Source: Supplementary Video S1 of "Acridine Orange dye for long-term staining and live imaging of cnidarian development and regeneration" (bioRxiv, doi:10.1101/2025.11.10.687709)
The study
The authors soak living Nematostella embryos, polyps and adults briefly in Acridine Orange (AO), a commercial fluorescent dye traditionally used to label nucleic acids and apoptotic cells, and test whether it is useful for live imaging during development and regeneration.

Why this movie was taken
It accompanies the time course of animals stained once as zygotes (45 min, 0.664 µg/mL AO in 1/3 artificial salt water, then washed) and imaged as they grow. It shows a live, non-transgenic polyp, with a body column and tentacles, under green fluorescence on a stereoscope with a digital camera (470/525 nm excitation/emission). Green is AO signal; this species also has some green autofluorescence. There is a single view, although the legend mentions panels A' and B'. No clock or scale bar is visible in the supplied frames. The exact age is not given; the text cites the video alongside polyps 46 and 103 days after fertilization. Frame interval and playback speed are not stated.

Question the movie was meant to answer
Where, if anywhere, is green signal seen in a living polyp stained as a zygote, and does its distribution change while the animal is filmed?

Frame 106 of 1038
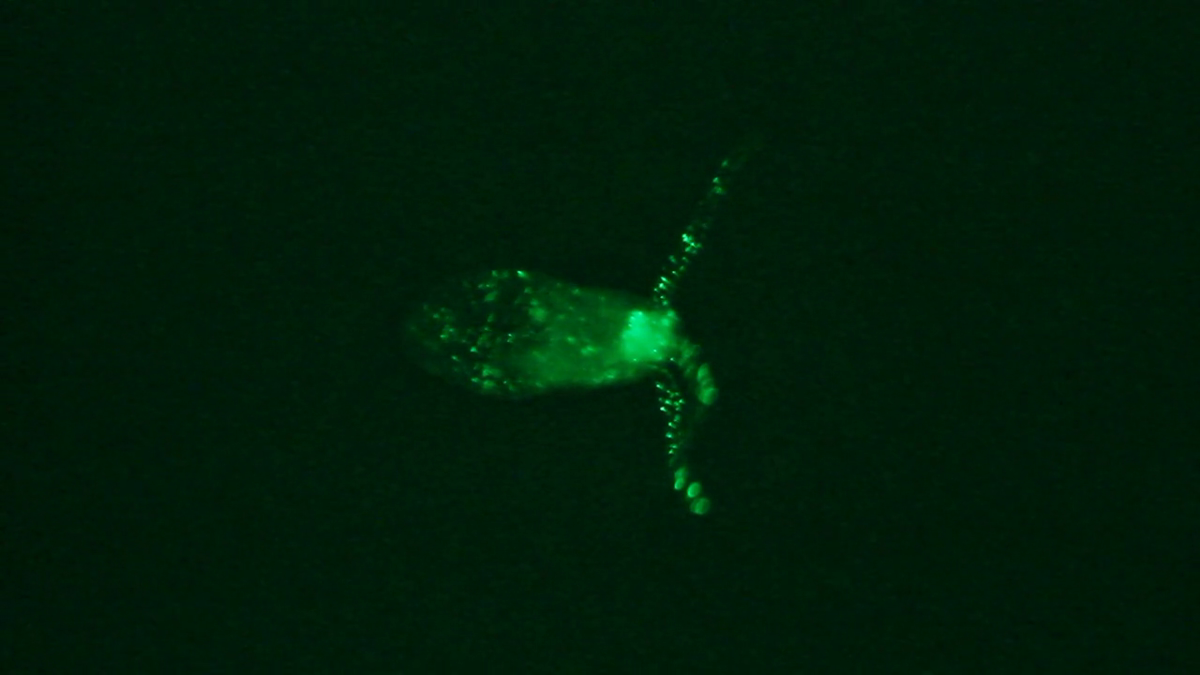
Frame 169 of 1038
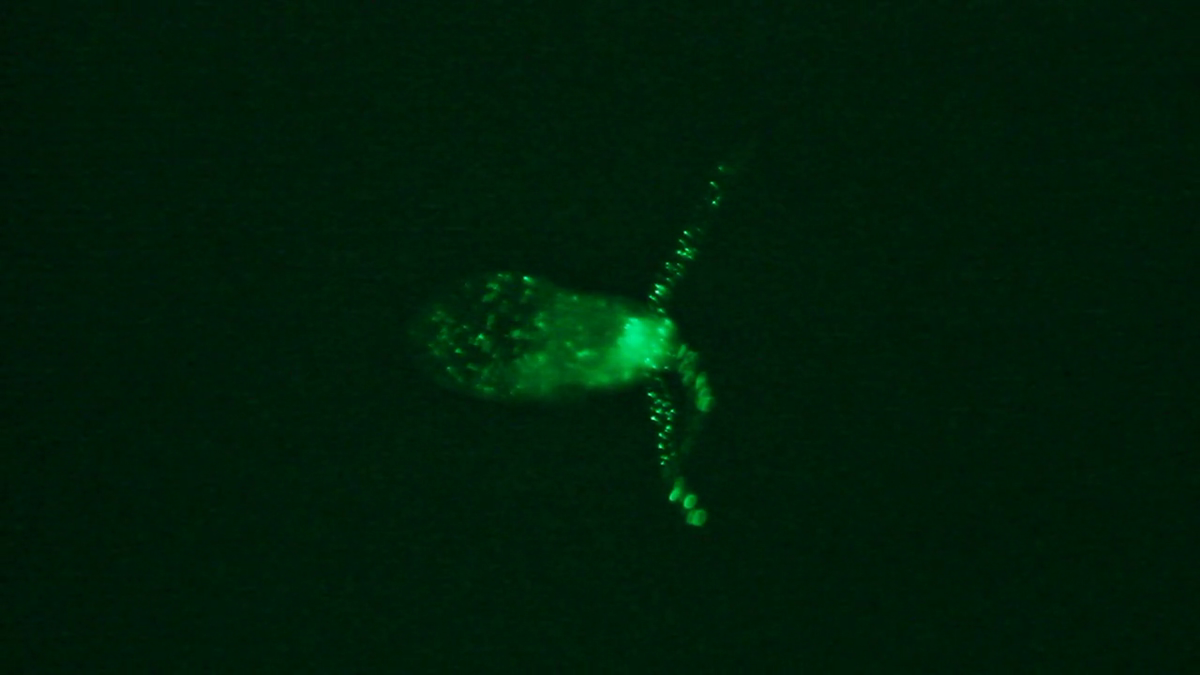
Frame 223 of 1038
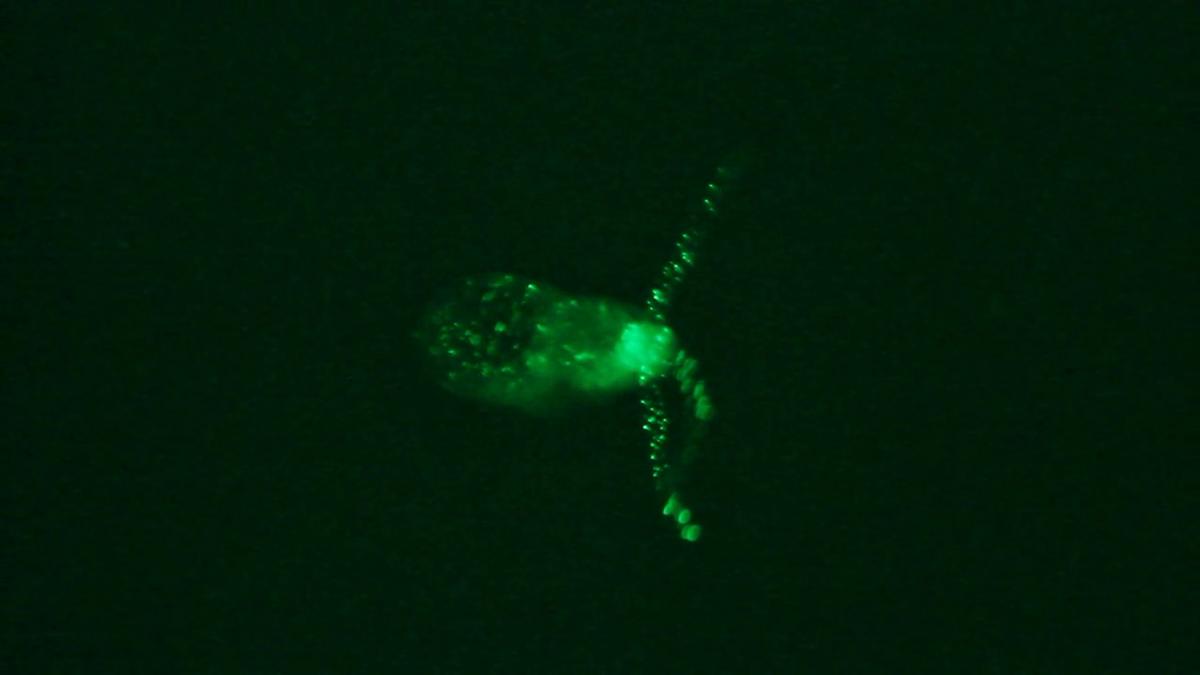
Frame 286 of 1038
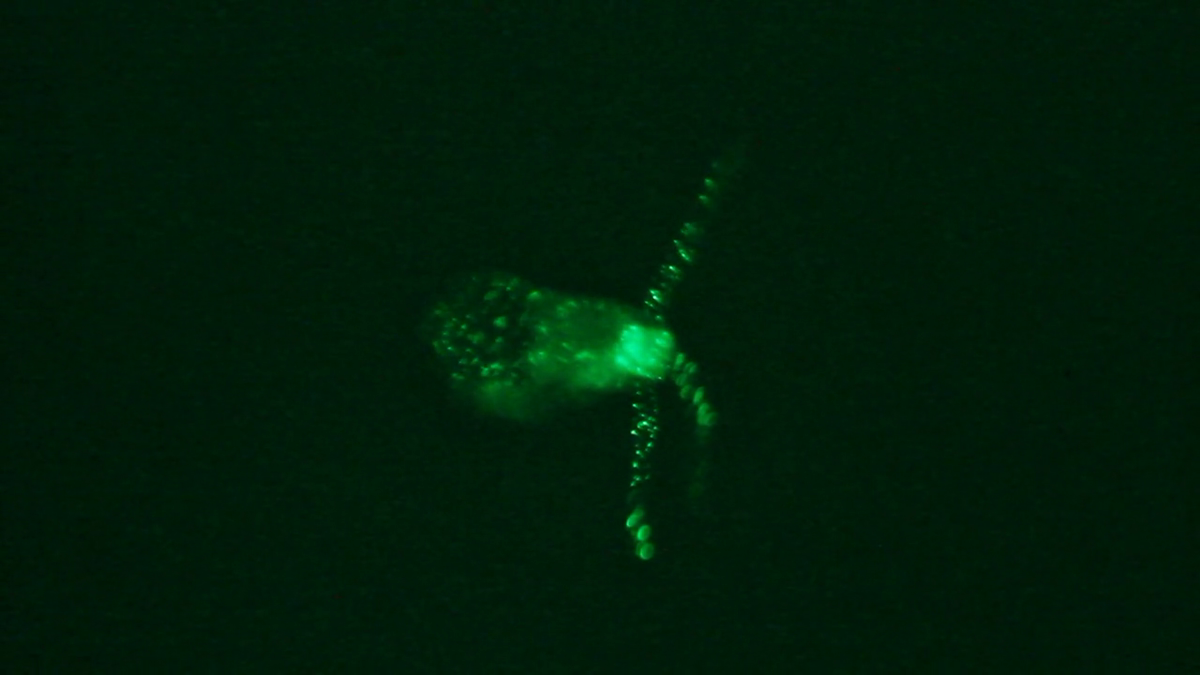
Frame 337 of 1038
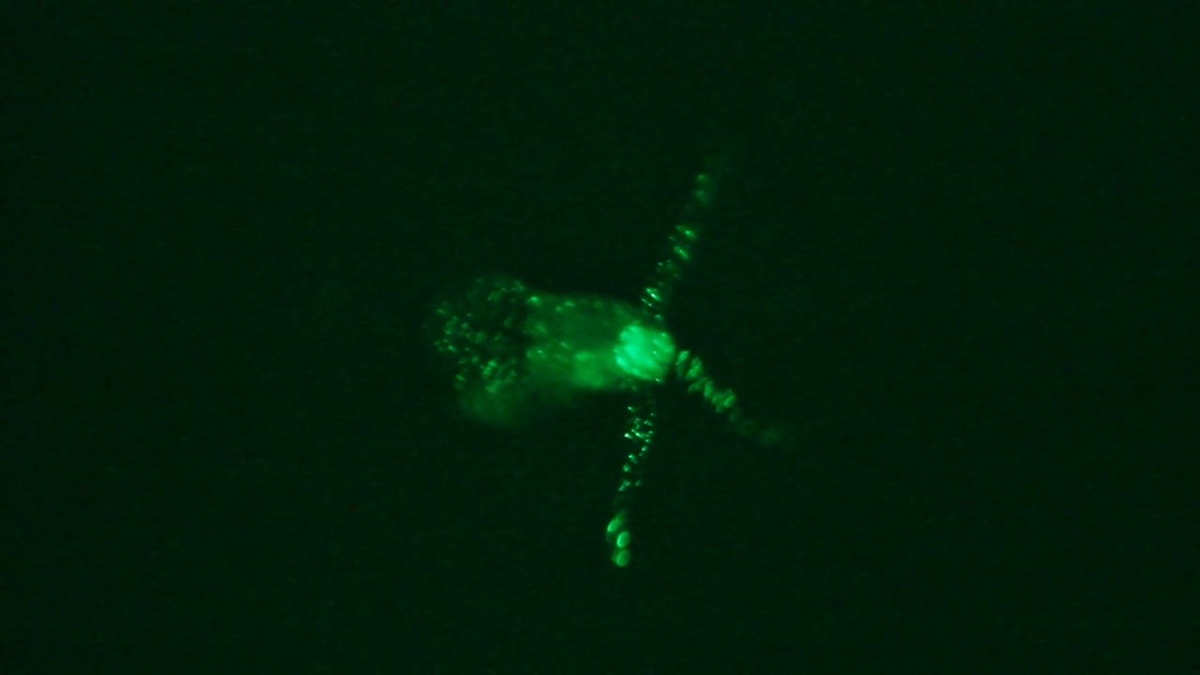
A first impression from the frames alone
A mobile body shuttles, pausing and reversing near the same fixed clusters. Seen: bodies leave or join the mid-length group at 106-169, and one reverses and passes it at 286-337. After about 741 a bright body goes from that group to the basal cluster, pauses beyond it, returns outward and then drifts part of the way back. The fixed points do not follow. Inference: repeated turning near the same places could mean a recirculating eddy set by tentacle shape, transient adhesion of a cell to particular wall sites, or patrolling by a motile cell. If the pauses are real docking, mobile and fixed bodies could be two states of the same cells, an exchange that the two-population account in the notes does not consider. Continuity through the blurred middle of the movie is not established.

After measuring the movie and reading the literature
Glowing particles travel both ways inside tentacles
In one living sea anemone polyp, small dye-labelled bodies travel up and down the tentacles and turn around while other labelled spots stay fixed in place, most likely as material adrift in the body cavity, which is already described in this species.

What cannot be tested comes first: this single movie of one polyp has no clock, scale, depth information or tracer, so the force moving the bodies, their identity and whether they adhere are all inferred.

Straightening the upper-right tentacle separates wall-fixed spots from bodies that move past them. Both long reversals that the first reader described exist. Before the blur, a bright body drifts inward, turns near frame 255-260 and runs out past a fixed spot. After it, a bright body travels in past the basal cluster, turns near 870 and comes back to the cluster by 901. The continuation, outward and then partly back, cannot be given to that body: two bodies merge with the cluster at 901-921 and two emerge.

Not all bodies move together. Leaving out one nearly stationary body, 4 of 7 overlapping pairs of segments run in opposite directions and 3 of 7 in the same. Uniform bending or contraction therefore cannot be the cause. Mobile bodies appear in 3 of 3 tentacles. The simplest reading is labelled cells or clumps adrift in the body cavity, carried by internal flow (about 75%); self-propulsion remains possible (about 20%).

Several measurements do not help this reading. Bodies do not keep to stable inward and outward lanes, so a fixed eddy is not shown. Outward runs looked faster, but the difference loses significance when the slow outward body is included or each presumed body counts once. And one body moves out at 0.53 px/frame, then for about 130 frames at 0.057, the drift of the wall beside it. That could be temporary docking or still water.

Docking at preferred sites was tested directly. Nine stops or turns lie no nearer to fixed spots than random positions (3.3 versus 3.0 px, p=0.69). A power check shows that the test would catch docking only if nearly all stops were at spots, so occasional docking stays open. No long-fixed spot was shown to detach.

The source paper cites the video for 'motile cells in the body column' but does not describe tentacle traffic; all five figures were opened and none plots motion. The nearest paper, PMC4877951, already lists a movie of small cellular material moving through the tentacle lumen of an immature Nematostella, and nematosomes resting on inner walls. Two-way tentacle flow is known in black corals. The motion is real, and ordinary. Only exchange between fixed and mobile cells would be new, and it is not demonstrated.

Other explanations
1. Self-propelled bodies (motile cells or nematosomes) as the main cause, about 20%. For: the source authors write 'motile cells'; nematosomes are ciliated and come to rest on inner walls. Against: in small polyps the circulating material is largely unicellular and nematosomes appear near maturity; age and size are unknown here, so not excluded. Passive drift versus self-propulsion is untested.

2. Transient docking, on top of either, about 30%. For: 1 body moves at 0.53, then at wall speed for about 130 frames. Against: no enrichment of 9 stops at fixed spots (p=0.69, weak test); in 2 of 2 long reversals the turn is gradual. A stagnant patch of fluid would look the same.

3. A fixed recirculating eddy set by tentacle shape, about 15%. For: 2 of 2 long reversals and part of the late lane pattern. Against: lanes and turning sites differ between early and late.

4. Bending, stretching or drift, under 3%: opposite motions and stable fixed spots.

5. Focus or tracking artefact for the motion itself, under 3%; it does break identity at 395-700 and 901-921.

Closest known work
PMC4877951 (opened; text and movie captions, movies not viewed) is the nearest. Same species: its movie 2A is 'small cellular material moving through the tentacle lumen of a primary/immature polyp', 2B adds nematosomes in an adult tentacle; nematosomes occasionally rest on the inner wall. Left over here: Acridine Orange contrast, individual reversals, and one body that stops. Only details of a known traffic.

PMC13319206 (opened): bidirectional flow in black coral tentacles, 0-300 um/s, attributed to cilia. Other species, calibrated flow.

PMC13354778 (opened): nematosomes as motile phagocytic bodies in the Nematostella gastric cavity; not tentacle traffic.

PMC8350327 (abstract only): Nematostella phagocytes; a possible identity.

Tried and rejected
Single-body story after 741: unproven.
Stops at fixed spots: no enrichment, low power, positions picked by eye.
Stable two-lane loop: failed.
Outward faster than inward: dropped, depends on which segments are counted.
Tumbling of jittering features: not claimed; the maximum may hop between overlapping bodies.
Segments were traced with hand-placed guides, so counts are not an unbiased census; one small outward track has low contrast (16 of 22 points above threshold).
Tracker E47 merged with E60 and was discarded.
Acridine Orange in cnidocytes: one search, nothing useful.

